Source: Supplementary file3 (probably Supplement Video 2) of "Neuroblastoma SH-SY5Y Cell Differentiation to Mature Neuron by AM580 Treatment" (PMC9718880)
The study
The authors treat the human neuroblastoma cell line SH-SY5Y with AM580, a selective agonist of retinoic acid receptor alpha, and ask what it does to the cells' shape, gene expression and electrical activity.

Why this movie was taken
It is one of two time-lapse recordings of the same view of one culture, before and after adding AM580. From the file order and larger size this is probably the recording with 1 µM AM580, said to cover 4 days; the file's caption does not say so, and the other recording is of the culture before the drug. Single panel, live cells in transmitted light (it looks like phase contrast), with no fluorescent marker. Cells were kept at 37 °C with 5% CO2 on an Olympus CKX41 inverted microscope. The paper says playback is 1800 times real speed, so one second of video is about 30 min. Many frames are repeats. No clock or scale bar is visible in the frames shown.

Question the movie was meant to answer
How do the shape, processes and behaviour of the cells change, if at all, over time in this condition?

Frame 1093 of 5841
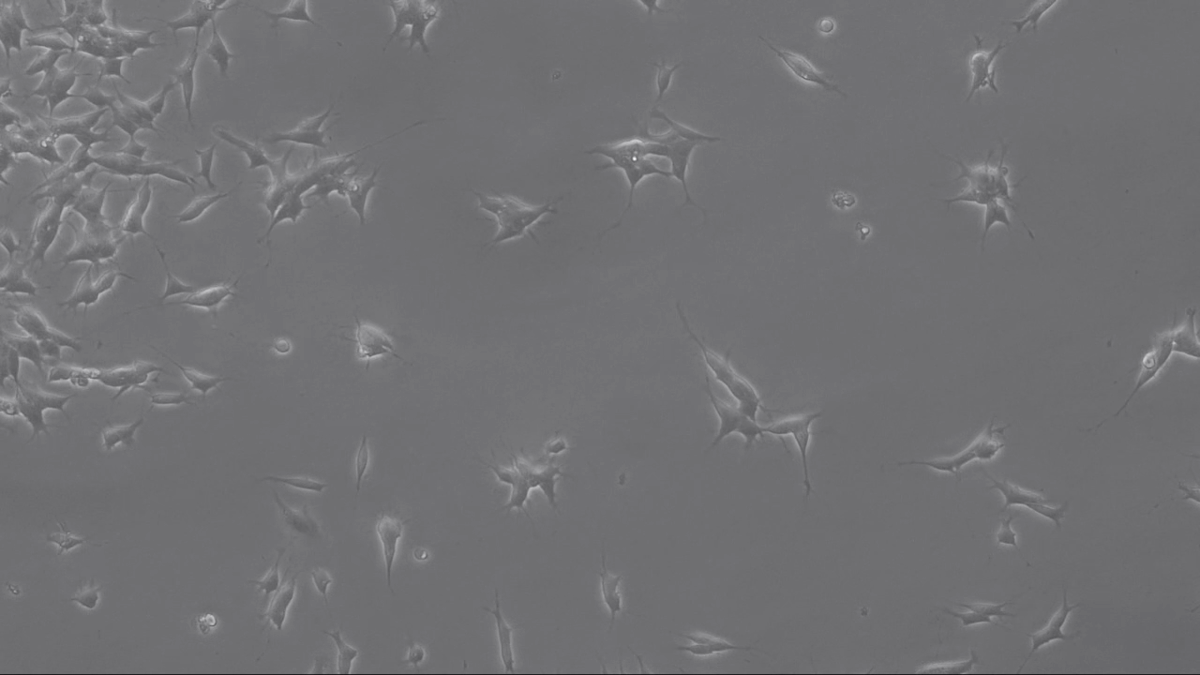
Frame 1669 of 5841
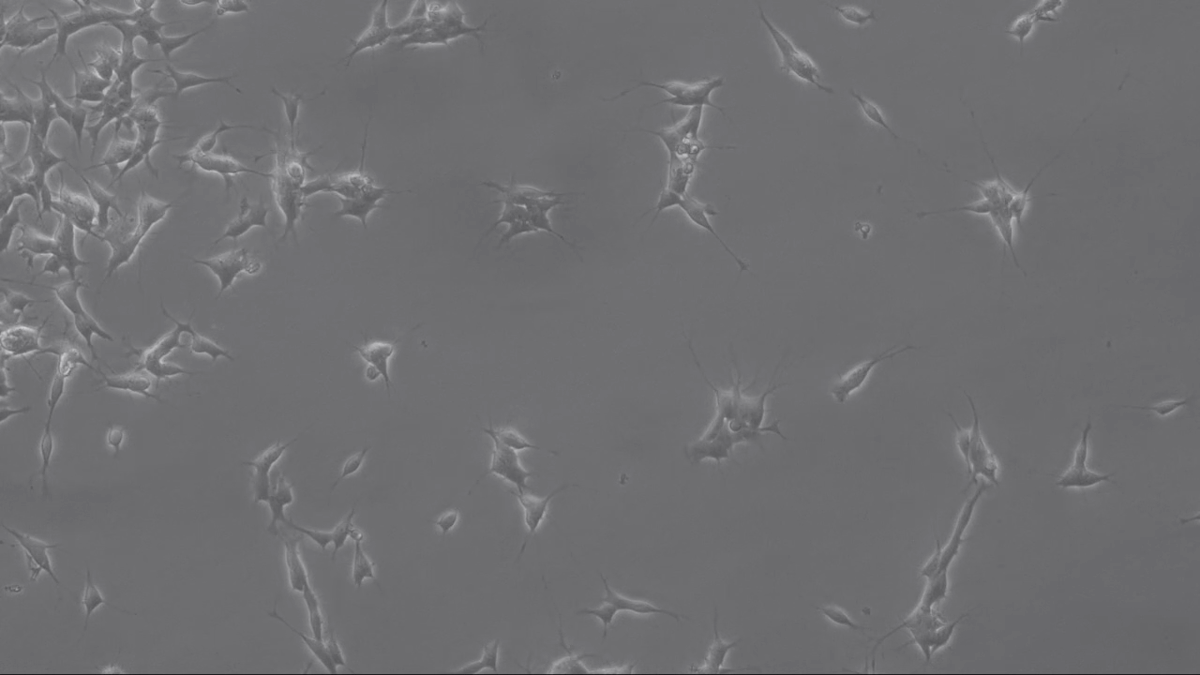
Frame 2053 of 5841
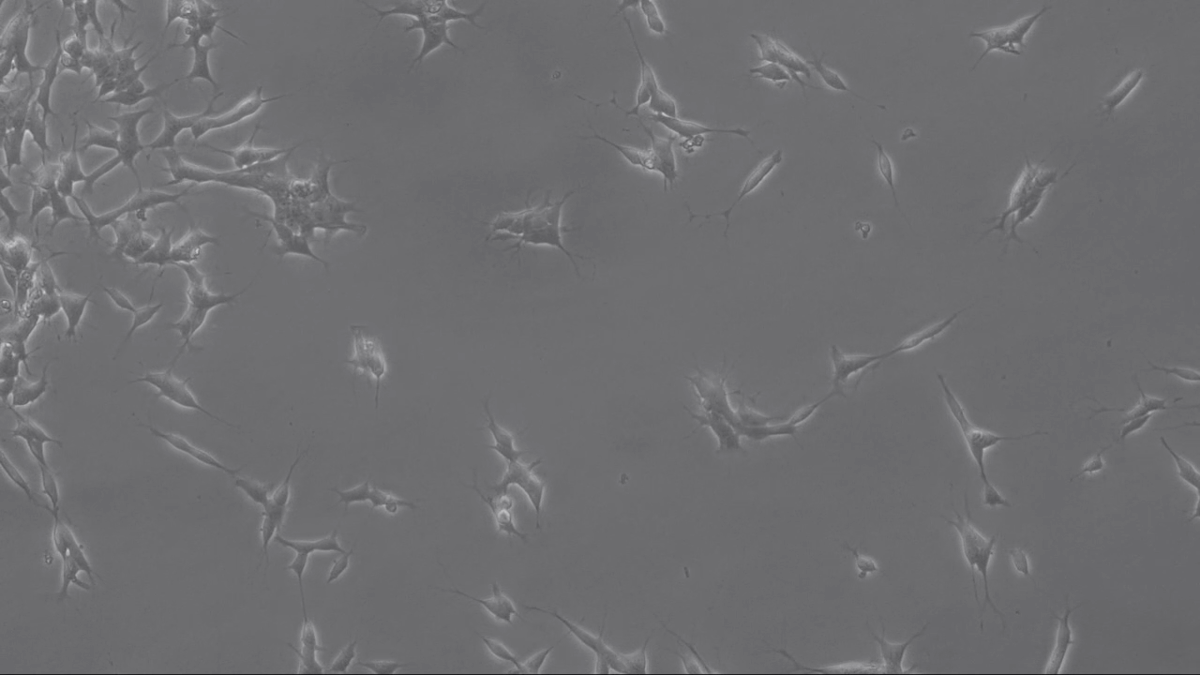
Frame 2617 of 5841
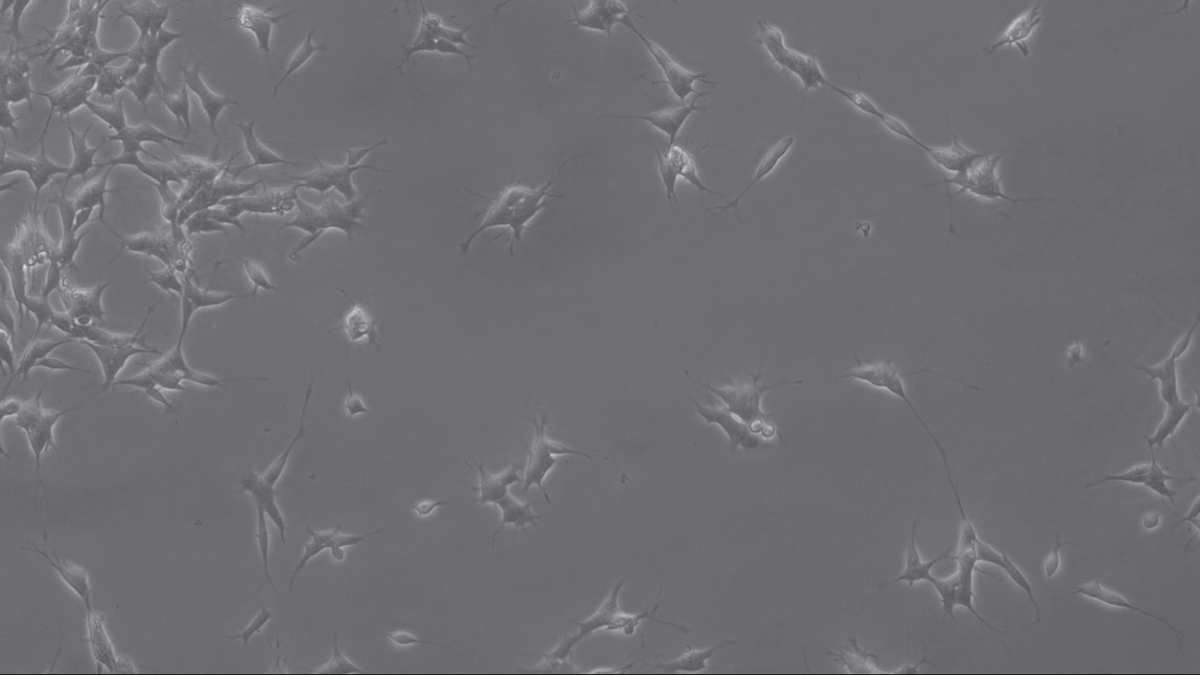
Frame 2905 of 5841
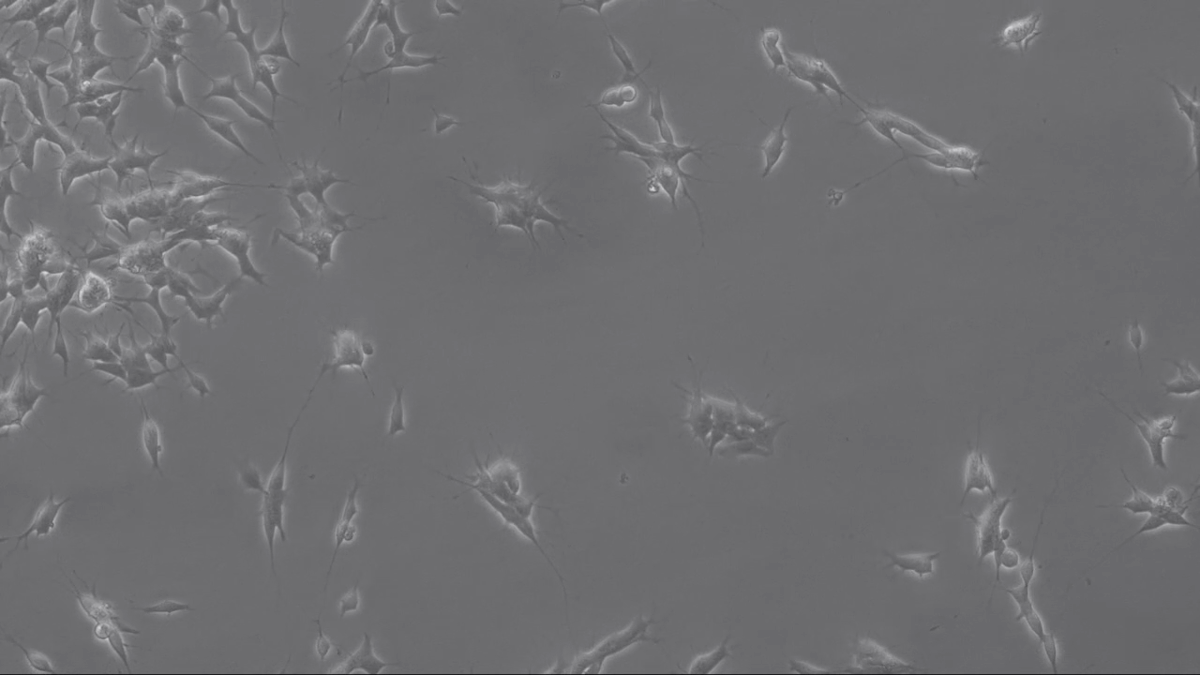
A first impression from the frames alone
One small lineage keeps the same diagonal axis for roughly 55 hours. In the sampled frames the spindle, pair and chain here repeatedly lie along the same diagonal toward the star-shaped group, including before contact (about 1000-2333), during the chain (2617-3333) and after it breaks (3500-4165). Other groups reorient within hours. After about 4333 the axis is lost. Inference: a retained polarity axis, a deposited adhesive track, retraction fibres, or a scratch in the dish could store direction.

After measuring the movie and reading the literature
Two cell sites keep fixed axes for days
At two places in one dish, spindle-shaped nerve-tumour cells kept returning to the same direction for two to four days, even after balling up, while elongated cells at the other places measured had lost their direction within about 10 to 15 hours; why is untested.

What is untested comes first: nothing here is labelled and there is one dish, so the cause cannot be shown.

Spindle-shaped SH-SY5Y cells usually change direction within hours. The first reader saw one small group that seemed to keep its diagonal for about 55 hours. That is real. The object there lies at 29 degrees with an axial resultant of 0.90 between frames 831 and 4161. Measured the same way, elongated cells elsewhere do not: at 25 hours this site scores 0.85, while the six other comparable places have a median of 0.02 and none reaches 0.7. At 5 hours 4 of 21 other places do reach 0.7, so only the long persistence is unusual. Drift is about one pixel and sampled frames are not duplicates.

It is not one special lineage. A second site near the top right holds the opposite diagonal, -33 degrees, through the movie (0.87 at 25 hours, no edge clipping). The count is therefore two sites. Before the drug, the first site's cell held its axis for about 8 hours after arriving, but the second site was ordinary (0.30 at 15 hours). Whether AM580 matters cannot be told.

The axis is not rigid. The first group swings away around frames 600-740 and returns. All four clear roundings I viewed ended on the old axis: one at the first site and three at the second. These were picked, not counted exhaustively. Automatic counts are mixed: 33 of 35 elongation dips at the second site returned within 30 degrees, but only 2 of 4 at the first; six control groups gave 9/20 to 20/28.

In two of the three viewed roundings at the second site, thin processes stay out roughly along the axis, and beaded strands mark the first diagonal where its chain broke. I therefore favour retained fibres, adhesions or matrix, about 45%. A fine scratch or streak is close behind, about 30%: the first cell took its axis soon after arriving and later slid along it. My bare-substrate search found no line but would miss weak ones, and a control patch gave a faint diagonal signal. A pull towards the star-shaped group fits in direction, yet axis changes barely follow it (r = 0.15).

The paper describes long, slowly retracting processes and divisions, not axis persistence. Footprint memory over days in MDCK cells, shape memory after division and durable tracks are published. What remains new is a measured two-site example in neuroblastoma cells. Staining the cleared spot, or re-seeding it, would decide the cause.

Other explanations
(1) Pre-existing scratch or adhesive streak, about 30%. For: quick adoption on arrival; S1's early shift from (848,95) to (809,72) is along its own axis, about 30 deg; fixed sites. Against: bare substrate averaged before arrival shows no line at 30 deg. That test is limited: it found a synthetic 0.6 grey-level line clearly, 0.3 only marginally, and an empty control patch gave 0.46 at 36 deg, so weak scratches are not excluded. Loss of axis at 4500-5000 (R 0.12) speaks against a permanent groove, but the cluster is then barely elongated (1.43).
(2) Pull or attraction between S1 and the star-shaped group, about 15%. For: bearing 29.1 +/- 4.0 deg, median axis-bearing difference -0.6 deg; a real chain at 2611-3161. Against: axis changes barely follow bearing (r 0.15, n 287), though the bearing varies little so the test is weak; S2 has no visible partner in frame, but off-frame cells at its upper right cannot be excluded.
(3) Intrinsic polarity (centrosome, microtubules), about 5-8%. Not testable here; 4 of 4 viewed roundings do not by themselves exclude it.
(4) Chance and post-hoc choice of the straightest sites, about 5%: only 6-10 comparison places at 10-25 h.
(5) Imaging or segmentation artefact, under 2%.

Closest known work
NEAREST: PMC8257581 (opened): MDCK cells leave long-lived fibronectin and laminin footprints that steer their later paths, followed over 48-96 h on patterned lines and 2D surfaces. Same: place-bound memory over days. Differs: epithelial; paths and polarity, not the long axis of near-stationary cells; the footprint was stained there, not here.
PMC7614879 (opened): retraction fibres and adhesions let daughters re-spread in the mother's footprint. Same: return after rounding. Differs: one division, not days.
PMC10431708 (opened): fibroblasts leave membranous tracks, stable for days, that cancer cells follow and erase. Differs: tracks made by another cell type.
PMC7521479 and PMC12531216: search abstracts only.
LEFT AS NEW: a measured multi-day axis at 2 sites in unpatterned SH-SY5Y; none of the titles or abstracts retrieved in my searches described it.

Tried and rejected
Withdrawn from my first version: that S2 was already persistent before the drug and that the drug is not needed (S2 pre-drug scores are ordinary beyond 10 h). Fixed-window mask moments gave false persistence where windows clipped neighbours. An ellipse-based edge filter wrongly discarded most S2 objects (129 of 574 kept, R 0.70); true mask contact with the edge found none. Nearest-object tracking at S2 in the pre-drug movie hopped between cells. Scripts in checks gave no printed output; a check failed. Footprint shape does not single out S1 or S2: S1's is 3.63, but other sites reach 3.4-5.7, some edge-clipped. The brightness filter for rounding found 7 candidates at S2, several not truly round, and none at S1.

